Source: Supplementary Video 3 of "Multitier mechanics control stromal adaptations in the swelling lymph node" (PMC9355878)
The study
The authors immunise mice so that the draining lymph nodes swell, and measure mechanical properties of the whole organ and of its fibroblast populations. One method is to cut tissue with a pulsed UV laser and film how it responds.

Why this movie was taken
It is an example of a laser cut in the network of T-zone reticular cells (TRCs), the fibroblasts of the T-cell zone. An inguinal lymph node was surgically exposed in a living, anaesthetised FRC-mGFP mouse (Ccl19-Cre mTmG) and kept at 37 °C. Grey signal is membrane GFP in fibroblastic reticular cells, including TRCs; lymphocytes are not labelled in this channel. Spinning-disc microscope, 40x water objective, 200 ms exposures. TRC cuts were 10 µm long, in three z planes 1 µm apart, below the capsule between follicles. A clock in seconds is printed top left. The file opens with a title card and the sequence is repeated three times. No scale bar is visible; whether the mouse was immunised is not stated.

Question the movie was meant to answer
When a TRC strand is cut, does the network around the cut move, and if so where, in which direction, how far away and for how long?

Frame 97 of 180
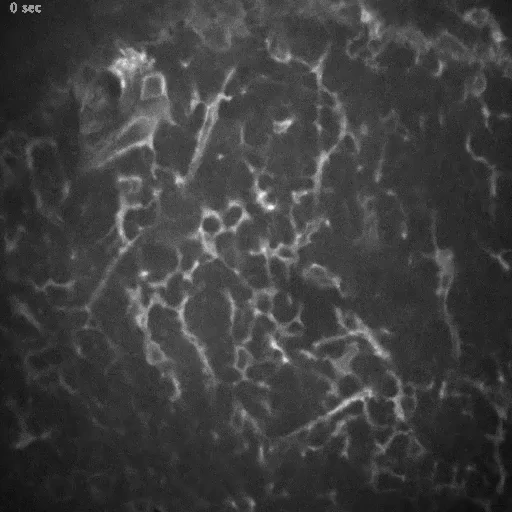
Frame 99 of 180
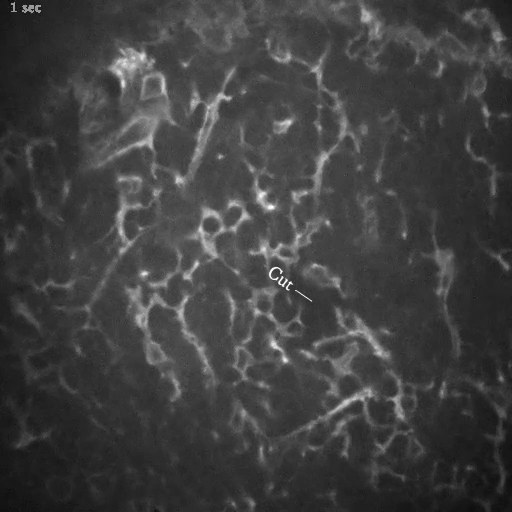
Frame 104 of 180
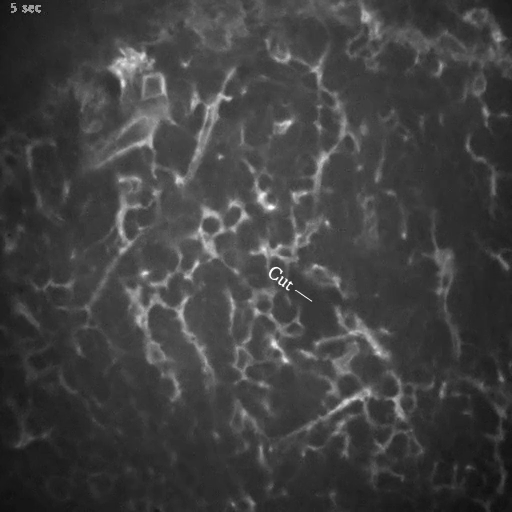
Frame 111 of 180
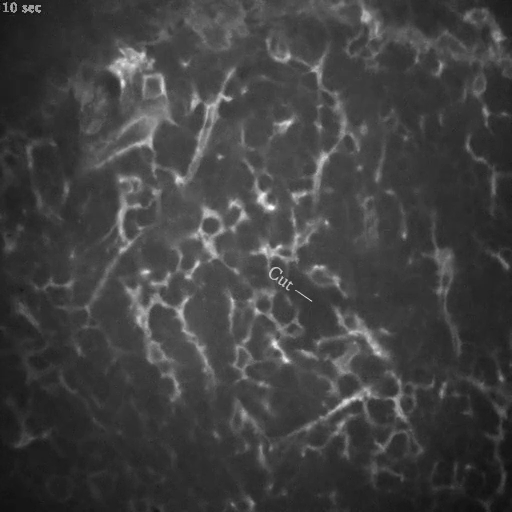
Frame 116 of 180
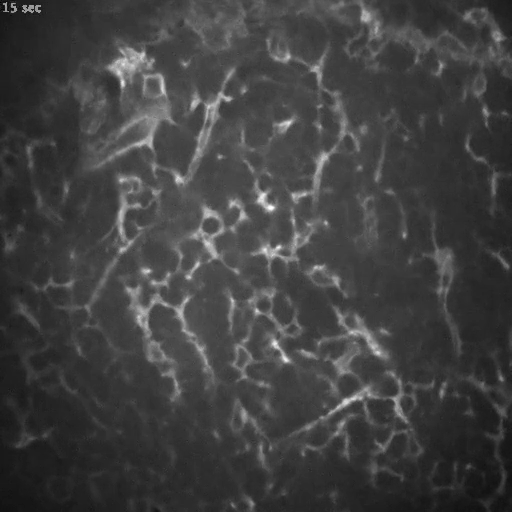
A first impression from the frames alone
Delayed, one-sided, slow retraction with no visible fast recoil. Seen: the loop barely moves until about 4 s. Its gap-facing wall then moves away from the line and slows by about 18 to 21 s, ending almost 2 µm away as measured in the notes. The ring end stays put, so the loop narrows. Established: a cut elastic strand with drag normally recoils fastest at the start. A lag followed by creep is therefore unusual. Inference: a side connection may have held the loop and then slipped or peeled, load may have passed slowly through matrix and packed lymphocytes, the wound gap may have swelled and pushed the wall, or a lymphocote-sized cell may have left the loop. A wall tilting through focus is also possible.

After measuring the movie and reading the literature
Slow network creep after an unseen laser cut
After a laser cut in a mouse lymph node, one fibroblast wall beside the cut drifted about 1.1 to 1.7 µm over 21 seconds, three of four measured rows only after a 3 to 4 second pause, but the film starts after the cut, so a fast first recoil could not be seen and the cause of the pause is untested.

T-zone reticular cells form a pre-stressed net among packed lymphocytes. Cutting one strand should give a quick recoil and then slower settling. The first reader saw only the slow part, on one side, after a pause. The tests that would settle it, pre-cut frames, sham cuts, z-stacks and labelled lymphocytes, do not exist for this movie.

The slow movement is real in 4 of 4 measured rows: the wall facing the cut moved 1.1-1.7 µm in 21 s while the ring stayed within about 0.1 µm. Far tissue typically moved 0.2-0.3 µm.

The missing fast recoil cannot be judged. The paper labels the first image of this field 'directly after cutting', and the cut site is already dark in frame 97. Video 4, with pre-cut frames, shows what is missing: in 2 of 2 cuts the gap opens within the cut window and edges then creep for more than 20 s.

The pause is partly real. In 3 of 4 rows a 3-4 s lag fits better, and synthetic walls without a lag were read correctly even after heavy compression. But the fourth row moved at once, a window and an automatic ridge point on the same wall show no lag, the near-field average rose at once, and the lagged rows differ by less than a pixel in those seconds.

Nor is the response one-sided. The loop on the other flank moved too, also lagged, and changed from a filled patch to an open ring, which suggests tilt.

Is the pause specific to the cut? The evidence is split. In a window survey 3 of 12 far movers lagged, one by 1.6 µm at 54 µm. In a ridge survey 0 of 98 far ridges did, which speaks against ordinary motion as the cause; but 0 of 39 ridges within 40 µm did either. In Video 4 the pause is clear in 1 of 2 cuts, with brightness recovery in those same seconds as a caveat.

The best reading, about 65%, is slow viscous repositioning after an unseen immediate recoil, with tilt and tissue motion added. The mechanism is inferred. The paper says this in words and plots end-point vectors for this field; the companion paper plots FRC recoil curves. Only the pause would be new, at about 14%.

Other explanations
1. Tilt or movement through focus. About 40% as a contributor. For: the wall sharpens, the triangular loop appears, the upper loop turns from patch to ring. Against: far contrast is constant, so not whole-field defocus. Needs a z-stack; cannot be run.
2. Background motion by lymphocytes or tissue flow, unrelated to the cut. About 20% as main cause. For: 4 of 102 far windows moved 1 µm or more, one with a 3.7 s lag. Against: 0 of 98 far ridges lagged with t0 2-6 s and only 2 of 98 moved 1 µm or more; the wall is among the largest movers.
3. A side link that held, then slipped or peeled. About 14%. For: 3 of 4 rows, the upper loop, and 1 of 2 cuts in Video 4. Against: row 324, the 2D window, the automatic ridge point and the near-field average. No link is seen breaking.
4. Wound swelling pushing the wall. About 8%. The upper loop's top edge moved downward, toward the cut, which a simple push does not predict.
5. A lymphocyte leaving the loop. About 10%. The loop narrows, but lymphocytes are unlabelled and no exit is resolved. Untested.
6. Compression, tracking or drift artefact. Below 5% in Video 3. In Video 4, brightness recovery over the first ~3 s could mask early edge motion, so that pause is less secure.
These overlap and are not meant to sum to 100%.

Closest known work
PMC9355878 (source, opened): the nearest; immediate recoil, then local repositioning, with end-point vectors for this very field. Same: the slow movement. Different: no time course and no lag.
PMC9355877 (companion, passages opened): laser ablation of the lymph node FRC network; mean initial recoil 0.42 µm/s, recoil in all directions next to the cut, recoil curves plotted. Same: displacement of this network over time after a cut. Different: ex vivo, another driver; no lag in the passages read, and its curves were not viewed.
PMC10366990 (Drosophila recoil protocol, one passage opened): advises five pre-cut frames and about 90 s to reach the plateau. Same: slow relaxation expected. Different tissue; no lag in the passage.
Left as new: only the 3-4 s pause on some segments, which is weak. Six searches gave no report of it; that is not proof of absence.

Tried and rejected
Compression freezing early motion: rejected, four settings. Tracker unable to see early motion: rejected. Whole-field drift as cause: rejected, ring and inner wall hold still. Frame 97 as a pre-cut frame: rejected. Lag as a rule for the whole loop: rejected, 1 of 4 rows and two automatic measures lack it. One-sidedness: rejected. My own stronger claim that uncut places 'do the same': narrowed, because the ridge survey run for this check found 0 of 98; it now rests on 3 of 12 far movers in the window survey. A first block-tracking script failed and was replaced. Videos 1, 2 and 5 not opened: compression, a z scan and fixed stacks cannot act as sham cuts.

